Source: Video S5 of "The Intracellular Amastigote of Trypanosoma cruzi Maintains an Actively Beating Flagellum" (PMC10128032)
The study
The authors examine the short flagellum kept by the amastigote, the stage of the parasite Trypanosoma cruzi that replicates in the cytoplasm of mammalian host cells. They use live imaging of parasites inside host cells and after isolation from them.

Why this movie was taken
It is one of a set that looks at parasites of different genetic backgrounds. It shows a live Brazil strain amastigote inside a normal human neonatal dermal fibroblast; no drug treatment is mentioned. The parasite expresses SMP1-1-GFP (green), a flagellar-targeted GFP that marks the flagellum. No marker for the host cell is mentioned in the caption, and no other colour is seen in the first and last frames. Single panel, 128 by 128 pixels, imaged in one 2D plane. The printed clock runs from 0.00 to 21.86 s over 293 frames (about 0.075 s apart if evenly spaced). Scale bar 2 µm. The strain is taken from the caption and file order; nothing in the frames names it.

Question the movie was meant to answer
How does the flagellum of an intracellular amastigote of this strain behave over time, relative to the parasite body?

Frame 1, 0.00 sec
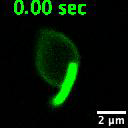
The system is a single Trypanosoma cruzi amastigote, the form that divides in the cytoplasm of a mammalian host cell, here a dermal fibroblast that carries no marker and so stays dark. In trypanosomatids, the flagellum grows from a basal body linked to the mitochondrial DNA (kinetoplast). It passes through a membrane infolding, the flagellar pocket, before it emerges. In the motile insect stages, axonemal dynein slides the microtubule doublets to bend a long flagellum for swimming. The amastigote keeps only a short one and has long been described as immotile, although electron microscopy shows that its axoneme retains the central pair and dynein arms (PMC10470501). The movie tests whether this flagellum bends or changes position relative to the body on a scale of seconds.

SMP1-1-GFP is strongly concentrated in one flagellum about 3.5 µm long, while a faint signal around the edge, probably plasma membrane, outlines a body roughly 3 by 4 µm. Just over half of the flagellum overlaps the body along one side, so its inner end probably lies in the pocket, though one plane cannot exclude it passing over or under the cell. The free tip projects about 1.5 µm and curves gently across the near end of the body. That bend could be a moment in a beat or a resting curve; one frame cannot tell.

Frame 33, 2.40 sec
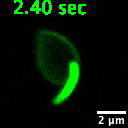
The amastigote's flagellum is actively beating: the curve at the start was the end of one movement, and three new bends follow within 2.4 s. A bend forms beside the body by 0.15 s, giving a slight S shape by 0.30 s, and the tip then dims and the flagellum reads shorter until 0.6 s. A second bend appears at 0.75 s and moves outward over the next 0.3 s, from about 1.4 to 2.4 µm along the shaft, while the inner part straightens behind it. The outer part then stays curved toward the near end of the body until about 1.7 s and partly unbends by 2.02 s, before a third bend forms at 2.10 s and persists to 2.40 s.

A bend moving along a flagellum of nearly constant length fits axonemal dynein sliding the doublets better than Brownian jostling or host cytoplasmic flow, which would mostly displace the parasite as a whole. The second bend clearly travels from base to tip, at roughly 3 µm/s; the direction of the other two is less clear. The intervals of about 0.6 and 1.35 s are already uneven, and the long curved hold suggests that the dyneins can pause with the axoneme bent.

The body outline shifts slightly with the bends, perhaps rocked by the flagellum, without net travel. The tip dims around 0.4-0.5 s and slightly at 2.40 s, so some movement is probably out of plane.

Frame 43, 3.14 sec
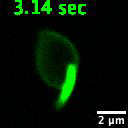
The flagellum is unbending slowly, and the curve shifts somewhat outward as it fades, which fits base-to-tip travel less clearly than the stroke at 0.75-1.05 s did. At 2.40 s the curve includes the inner half. By 2.55-2.62 s the inner half is straighter and most of the curve sits further out, and by 2.92 s the whole flagellum is only gently curved. Most of the change takes about half a second, with little more by 3.14 s.

The outward shift suggests dynein activity moving along the axoneme, though the curve mostly weakens, so elastic recoil after the dyneins disengage probably contributes. Swimming Leishmania and T. brucei usually beat tip to base, but both can switch to an asymmetric base-to-tip beat (PMC7595685, PMC9536576), and T. cruzi epimastigotes are also reported to use asymmetric base-to-tip waves (PMC10470501). The direction inferred here would therefore not be unusual for this parasite.

The inner end also shifts roughly 0.2 µm away from the body's side, while the far end of the body becomes blunter, so the cell probably rocks or tilts slightly. The tip fades from about 2.8 s, so some apparent straightening may be tilt out of plane.

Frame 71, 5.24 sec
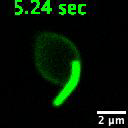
The amastigote's flagellum holds nearly still, then bends quickly, so its activity is intermittent rather than a continuous beat. From 3.14 to about 5.0 s it keeps a shallow curve and no new bend forms; its visible length falls from 3.2-3.4 µm to about 2.8 µm by 4.2 s as the dim tip leaves focus. Between 5.09 and 5.24 s the outer part swings back into view and the shaft bends sharply near where it leaves the body, with straighter segments on either side and the whole length bright.

Dynein-driven sliding concentrated near mid-flagellum probably makes this bend, and the pause of nearly 2 s may be a phase when the dyneins are largely inactive. The bright tip suggests that the earlier fading was tilt out of focus, so rotation into the plane could exaggerate the new curvature.

The inner end moves about 0.3 µm toward the body's far end and outward, while the pointed far end becomes rounder. The flagellum probably rocks the cell as it bends, although the cell tilting on its own could contribute. The bend appears too quickly in this interval to resolve its direction of travel.

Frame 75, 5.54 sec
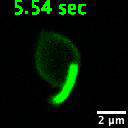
The amastigote's flagellum passes a bend from base to tip, and consecutive time points follow it directly, as in the stroke at 0.75-1.05 s. At 5.24 s the bend lies mid-flagellum. It moves progressively outward until, by 5.47-5.54 s, it occupies the outer third, while the inner part straightens behind it. The outer segment swings across the near end of the body until about 5.47 s.

The bend covers roughly 0.9 µm in 0.3 s, or about 3 µm/s, slow for an axonemal wave but matching the earlier stroke. Dynein-driven sliding is probably switching on progressively toward the tip and off behind the bend. Elastic recoil alone would more likely relax the curve than move it outward. The dimming tip is probably leaving the focal plane, so the end of the stroke is less certain.

The inner end shifts about 0.2-0.3 µm back toward the near end and inward, while the far end of the body becomes more pointed again. This partly reverses the previous displacement, consistent with rocking coupled to the stroke.

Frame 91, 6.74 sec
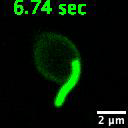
The amastigote's flagellum starts new bends and, by 6.74 s, takes on an S shape: the inner half still bows outward from the body while the outer half curves the opposite way. The dyneins are probably driving opposite senses of doublet sliding in the two segments, which recoil of a single bend or a push from the host cytoplasm would explain less easily.

A mid-flagellum bend is already back by 5.69-5.77 s, only about half a second after the last. The visible length then falls from about 3.6 to 2.8 µm by 5.92 s as the tip leaves focus, and the remaining shaft keeps a gentle curve. The tip returns from about 6.3 s, at first curving toward the near end of the body, and the shaft bends sharply mid-way by 6.51 s, so bending is recurrent but uneven in timing. From 6.51 to 6.74 s the main bend does not clearly move outward, so base-to-tip travel may not apply to every stroke.

As at 5.24 s, bending accompanies a 0.2-0.3 µm shift of the inner end toward the body's far end and a rounder far end. This repeat strengthens the case that beating rocks the cell.

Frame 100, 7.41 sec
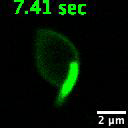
The amastigote's flagellum completes the stroke that began as an S shape, with two opposite bends clearing toward the tip in turn. The reverse curve in the outer half flattens by 6.89-6.96 s, leaving that part nearly straight as it swings across the near end of the body. The main bend shifts outward by 7.04 s, then by 7.19 s the inner part has straightened and only a shallow curve remains, mostly further out. So this bend did travel base to tip after a slow start, which weakens my earlier suggestion that this stroke might be an exception. Opposite bends in succession suggest that dynein activity alternates between the two sides of the axoneme.

The tip dims abruptly between 7.19 and 7.34 s, while its faint end stays visible, so it probably leaves focus rather than retracting. The inner end returns about 0.2 µm inward and toward the near end as the far end of the body becomes pointed again, repeating the rocking that accompanies each stroke.

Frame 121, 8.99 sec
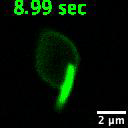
The amastigote's flagellum enters another quiet phase, relaxing slowly instead of starting a new stroke. It keeps a shallow curve through 7.94 s, with a visible length of only about 2.8 µm, then loses part of that curve and reads about 3.1 µm at 8.99 s as its dim outer part becomes easier to see. No sharp bend or S shape forms at any point in the interval. With the similar lull from 3.14 to about 5.0 s, this supports intermittent beating. The dyneins are probably mostly inactive while axonemal elasticity draws the shaft straighter, though slight tilt could flatten the curve too.

The inner end shifts about 0.2-0.3 µm inward and slightly toward the near end, so a strip of body now separates it from the side membrane. The far end becomes rounder at the same time. Earlier, rounding accompanied bending and outward displacement, so my link between body shape and stroke was too simple; the cell probably also rolls or tilts slowly between strokes.

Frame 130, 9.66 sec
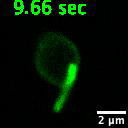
The amastigote's flagellum leaves its quiet phase and bends largely out of the focal plane. It holds a shallow curve until about 9.29 s. The SMP1-1-GFP signal then dims along the outer half by 9.43 s and through the middle by 9.66 s, while the inner third stays bright and the tip becomes clearer. GFP redistribution along the membrane would probably be too slow for this, and a rigid tilt should change focus steadily along the shaft, so the middle has probably arched out of focus while both ends remain nearer to it. A faint reverse curve in the outer part suggests opposite bends again, probably from dyneins active on different sides of the axoneme.

The beat is therefore probably three-dimensional: some earlier fading that I put down to tilt may have been bending, and the estimate of about 3 µm/s captured only in-plane movement. The GFP was saturated along nearly the whole shaft in earlier strokes, which could have hidden milder dimming, so this need not be a new kind of stroke. The dimming's spread toward the base does not establish bend direction.

The inner end moves about 0.15 µm outward as the body rounds, again consistent with rocking.

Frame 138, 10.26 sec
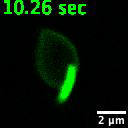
The amastigote's flagellum completes its out-of-plane stroke, and this one also appears to pass from base to tip. At 9.73 s only the inner 1.5 µm or so is bright. The middle then returns to focus, with a clear bend there by 9.88-9.96 s, and the bright stretch reaches about 2.6 µm by 10.26 s as that bend relaxes into a shallow curve. The edge of the focused stretch advances at about 3 µm/s at first, then slows, close to the earlier in-plane estimate.

The tip fades while the middle brightens. A rigid tilt about an in-focus base would not readily do both, so the axoneme is probably bending in three dimensions, with dynein activity shifting outward. The flagellum's apparent shortening probably reflects the tip leaving focus rather than retraction.

The body's far end becomes pointed again as the stroke clears, repeating the earlier rocking, although the inner end shifts only about 0.1 µm.

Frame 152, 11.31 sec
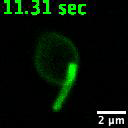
The amastigote's flagellum first recovers from its last stroke and then, by 11.31 s, appears to start another out-of-plane bend. From 10.26 to about 10.93 s it straightens slowly while its visible length rises from about 2.6 to 3.4 µm. Axoneme assembly could not add 0.8 µm in under a second, so the outer part is swinging back into focus, probably through elastic recoil with little dynein activity.

It changes little until 11.16 s. Within the next 0.15 s the signal from the middle outward drops while the inner third stays bright and a slight bend forms near the exit from the body. This resembles the onset at 9.43-9.66 s, about 1.8 s earlier, and suggests that dynein again arches the shaft out of plane. A quick tilt of the outer half remains possible.

The body's far end is already rounding by 10.78-10.93 s, before the new bend, so the rounding is not simply a result of bending and may reflect the cell rolling back between strokes.

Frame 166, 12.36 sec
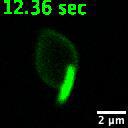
The amastigote's flagellum completes the out-of-plane stroke, which again passes from base to tip. At 11.46 s the shaft just beyond the body is dimmer than the tip, so a quick tilt of the whole outer half, which I had left open, now looks unlikely; the shaft has probably arched out of focus between two more focused ends.

The dim zone then moves outward as the inner part returns to focus. The bright stretch grows from about 1 to 2.2 µm by 11.83 s, then only to about 2.6 µm by 12.36 s, while the tip fades and the curve relaxes. This fast-then-slow course matches the previous stroke, suggesting that dynein activity sweeps outward before elasticity takes over. The tip has probably left focus, not retracted.

The body's far end becomes pointed from about 11.68 s, and by the end the inner flagellar end sits 0.1-0.2 µm inward and nearer the exit, repeating the rocking as a stroke clears.

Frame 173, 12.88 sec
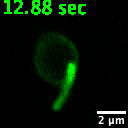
The amastigote's flagellum recovers and starts another out-of-plane bend, this time with little or no pause between the two. From 12.43 to 12.73 s the tip swings back into focus and the visible length rises from about 2.7 to 3.3 µm, roughly twice as fast as the previous recovery. Elastic recoil may be enough, but dynein driving the opposite sense of sliding could be helping.

A bend forms near the exit from the body by 12.80 s, and by 12.88 s the middle dims between a bright inner third and a clearer tip. The in-plane bend slightly precedes the strongest loss of focus, which fits a three-dimensional beat starting nearer the base. The last three onsets are about 1.6-1.8 s apart, so the recent beating looks slow but fairly rhythmic, more regular than my "intermittent" description suggested.

The far end of the body rounds from about 12.6 s, before the bend is obvious, and the inner flagellar end shifts about 0.15 µm toward it. The rocking therefore probably includes the cell's return during recovery.

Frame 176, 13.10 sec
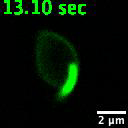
The amastigote's flagellum runs through the fast phase of its stroke, the third in a row to follow the same out-of-plane course. By 12.95 s the bright in-focus stretch has grown from about 1.3 to 1.8 µm, with a bend near the exit from the body. The faint outer part briefly turns the opposite way, suggesting that dyneins on different sides of the axoneme act in the two segments. The bright stretch then reaches about 2.3 µm by 13.10 s as the tip disappears from focus. This fits outward spread of dynein activity, although the focused edge is only an indirect marker of the bend, whose own outward travel is not clear here.

The far end of the body becomes pointed within these 0.2 s, starting almost with the stroke, so the flagellum is probably driving this phase of the rocking. The inner end moves about 0.1 µm outward and has not yet returned inward, so the pointing does not require the inward shift seen as earlier strokes cleared.

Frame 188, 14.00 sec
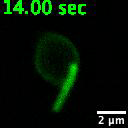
The amastigote's flagellum finishes its stroke and straightens quickly, then holds nearly still. Its visible length rises from about 2.4 to 3.2 µm between 13.10 and 13.40 s and levels off near 3.4 µm by 13.55 s. The curve fades largely in place without clearly moving outward, so elastic recoil with the dyneins disengaging may be enough, although active return sliding could help. No new bend has begun by 14.00 s, 1.2 s after the last onset, so the 1.6-1.8 s rhythm is not yet tested.

As the flagellum lengthens, SMP1-1-GFP dims along it, first near the inner end and later throughout. A steeply tilted shaft stacks more GFP per pixel, so I probably credited focus too much: some earlier bright, short phases may be foreshortening. A small whole-shaft shift out of focus could also dim it.

The body's far end rounds from about 13.55 s with little net movement of the inner flagellar end, suggesting that the cell rolls back during recovery.

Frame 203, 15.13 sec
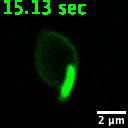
The amastigote's flagellum runs another complete power phase, the fourth in succession with the same three-dimensional pattern. A bend forms near the exit from the body by 14.23 s. By 14.38-14.53 s the middle fades between a bright inner third and a visible tip, so the shaft has probably arched out of focus again. This onset comes about 1.5 s after the last, slightly sooner than 1.6-1.8 s, so the beat is recurrent but only loosely timed.

The bright stretch then grows from about 1.4 to 2.1 µm by 14.75 s, roughly 3 µm/s, and slows as the tip disappears. The repeat fits dynein activity sweeping toward the tip. By 15.13 s the visible flagellum is shorter but much brighter than at 14.00 s, as either foreshortening or better focus would make it.

The body is still round at onset and becomes pointed only by 14.75 s, while the inner end then drifts 0.1-0.2 µm inward and toward the exit. This order supports the stroke driving that half of the rocking.

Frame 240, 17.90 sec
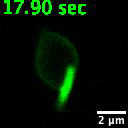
The amastigote's flagellum runs a fifth three-dimensional stroke, then recovers much more slowly, so its rhythm loosens again. It first straightens to about 3.4 µm by 15.58-15.7 s. By 16.02 s the middle is dim between a bright inner third and a distinct tip, about 1.6 s after the same stage of the previous stroke. The bright stretch then extends outward to about 1.8 µm by 16.47 s, with a bend near the exit and a faint outer segment. This again fits dynein activity spreading toward the tip, although the spread takes about twice as long as in the previous stroke.

The flagellum stays short, bright and gently curved from about 16.7 to 17.7 s and reaches only about 3 µm by 17.90 s. No further stroke starts in the 1.9 s after onset. Dynein disengagement may be delayed, or elastic return slower.

The body is round at onset, pointed by 16.47 s and largely remains so, while the inner end drifts about 0.2-0.3 µm toward the exit by 17.45 s. The delayed roll-back alongside delayed straightening supports coupling between body and flagellum, but slow tilting of the whole cell could contribute to both.

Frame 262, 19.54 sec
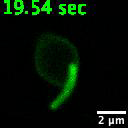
The amastigote's flagellum interrupts its slow recovery, shortens again without a full stroke, then extends and begins a full-length bend. From about 17.97 to 18.27 s its bright stretch shrinks gradually from about 2.4 to 2.1 µm, with a modest curve near the exit and a dim outer segment. No extension or dimming of the middle precedes this, unlike the previous strokes, and the body stays pointed, so it is either a weak, partial bend or a slow tilt of the shaft.

The short state persists to about 19.0 s, and the flagellum then lengthens to roughly 2.9-3.0 µm by 19.24-19.32 s as the tip comes back into view, probably by elastic recoil. By 19.54 s the shaft reads about 3.4 µm, bends sharply in the middle and is more evenly dim, so it now lies nearly flat in the plane. This is the first full stroke to begin since about 16.0 s, a gap of some 3.5 s that resembles the two earlier lulls. The run at 1.5-1.8 s was therefore a phase of activity, not a fixed rhythm.

The body rounds only with this late change, and the inner end shifts about 0.2 µm outward and toward the far end. The delayed roll-back thus again accompanies extension and the new bend, supporting mechanical coupling without showing which drives which.

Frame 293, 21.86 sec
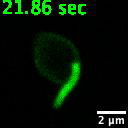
The amastigote's flagellum completes one more stroke and starts another before the movie ends. The bend at 19.54 s develops by 19.92 s into a bright inner stretch and a faint outer segment turned the opposite way. By 20.29 s that stretch has grown to about 2.4 µm and the tip is out of focus, again fitting dynein activity spreading outward. The flagellum then straightens to about 3.3 µm by 21.12 s, probably mostly by elastic recoil. It is bent again by 21.49 s, about 2 s after the last bend, and S-shaped by 21.86 s, so opposite bends coexist in one axoneme, as at 6.74 s.

The body's far end sharpens during the stroke and blunts as the new bend forms, while the inner flagellar end moves about 0.2 µm toward the exit and back, repeating the rocking.

Over 22 s, this flagellum beats repeatedly but irregularly, rocking the cell without net travel. It is not an inert remnant; what the beating does for the parasite is not shown here.

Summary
The *T. cruzi* amastigote keeps a flagellum about 3.5 µm long, marked by SMP1-1-GFP. Its inner half lies alongside the body, probably partly in the flagellar pocket, and the tip projects about 1.5 µm into the host cell. Axonemal dynein sliding the doublets probably drives the bending; amastigote axonemes retain dynein arms (PMC10470501).

About 13 bends start in 22 s. Three start within the first 2.1 s, then none until 5.2 s. Three follow between 5.2 and 6.5 s, including the S shape at 6.74 s that clears tipward by about 7.4 s. After a lull, strokes start near 9.5, 11.2, 12.8, 14.2 and 16.0 s, apparently partly out of plane. Only a weak shortening near 18 s precedes the next full strokes, near 19.5 and 21.5 s. The flagellum usually straightens or shortens between strokes, probably largely by elastic recoil and tilt. The body outline alternates between pointed and round without net travel.

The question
The movie answers the question clearly for this one amastigote: its flagellum bends repeatedly relative to the body, at uneven intervals of about 0.5 to 3.5 s, while staying attached in nearly the same place. The opposed bends at 6.74 and 21.86 s contrast with the nearly straight shaft at 14.00 s. Outward bend travel is clearest at 0.75-1.05 and 5.24-5.54 s, each covering about 1 µm in 0.3 s, and at 6.6-7.2 s. Passive jostling or host flow would not readily produce these shapes.

The answer is partial for the waveform. One plane cannot separate bending from tilt in short, bright phases such as 10.26 s. The GFP is saturated along most of the shaft for the first 9 s and fades by nearly half over the movie, so the apparent change from in-plane to out-of-plane strokes may be partly a matter of what could be seen. One cell cannot establish strain behaviour, and function is not tested.

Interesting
1. The clearest bends travel base to tip. *Leishmania* and *T. brucei* usually swim with tip-to-base waves but can switch to asymmetric base-to-tip beats (PMC7595685, PMC9536576), and *T. cruzi* epimastigotes are reported to beat base to tip (PMC10470501). The amastigote may therefore keep its species' cilium-like stroke, far slower. I am fairly confident in-plane, less so out of plane. Fast volumetric imaging could trace bends; dynein-arm mutants could test the mechanism.

2. The body usually becomes pointed as a stroke clears and round around the next onset, while the inner flagellar end often shifts 0.1-0.3 µm. The stroke may rock the cell and shift the pocket and kinetoplast. Recurrence is fairly certain, but causation is not, because rounding sometimes came first. Basal body and membrane markers in 3D, compared with a paralysed flagellum, would test this.

3. Beating alternates between lulls of about 3 s and clusters of strokes. This could reflect changing dynein regulation, energy supply or host resistance; illumination could add to it, though a lull already occurs early. I am sure of the irregularity, not its cause. Longer, dimmer recordings with calcium or ATP reporters, inside hosts and after isolation, could distinguish these.

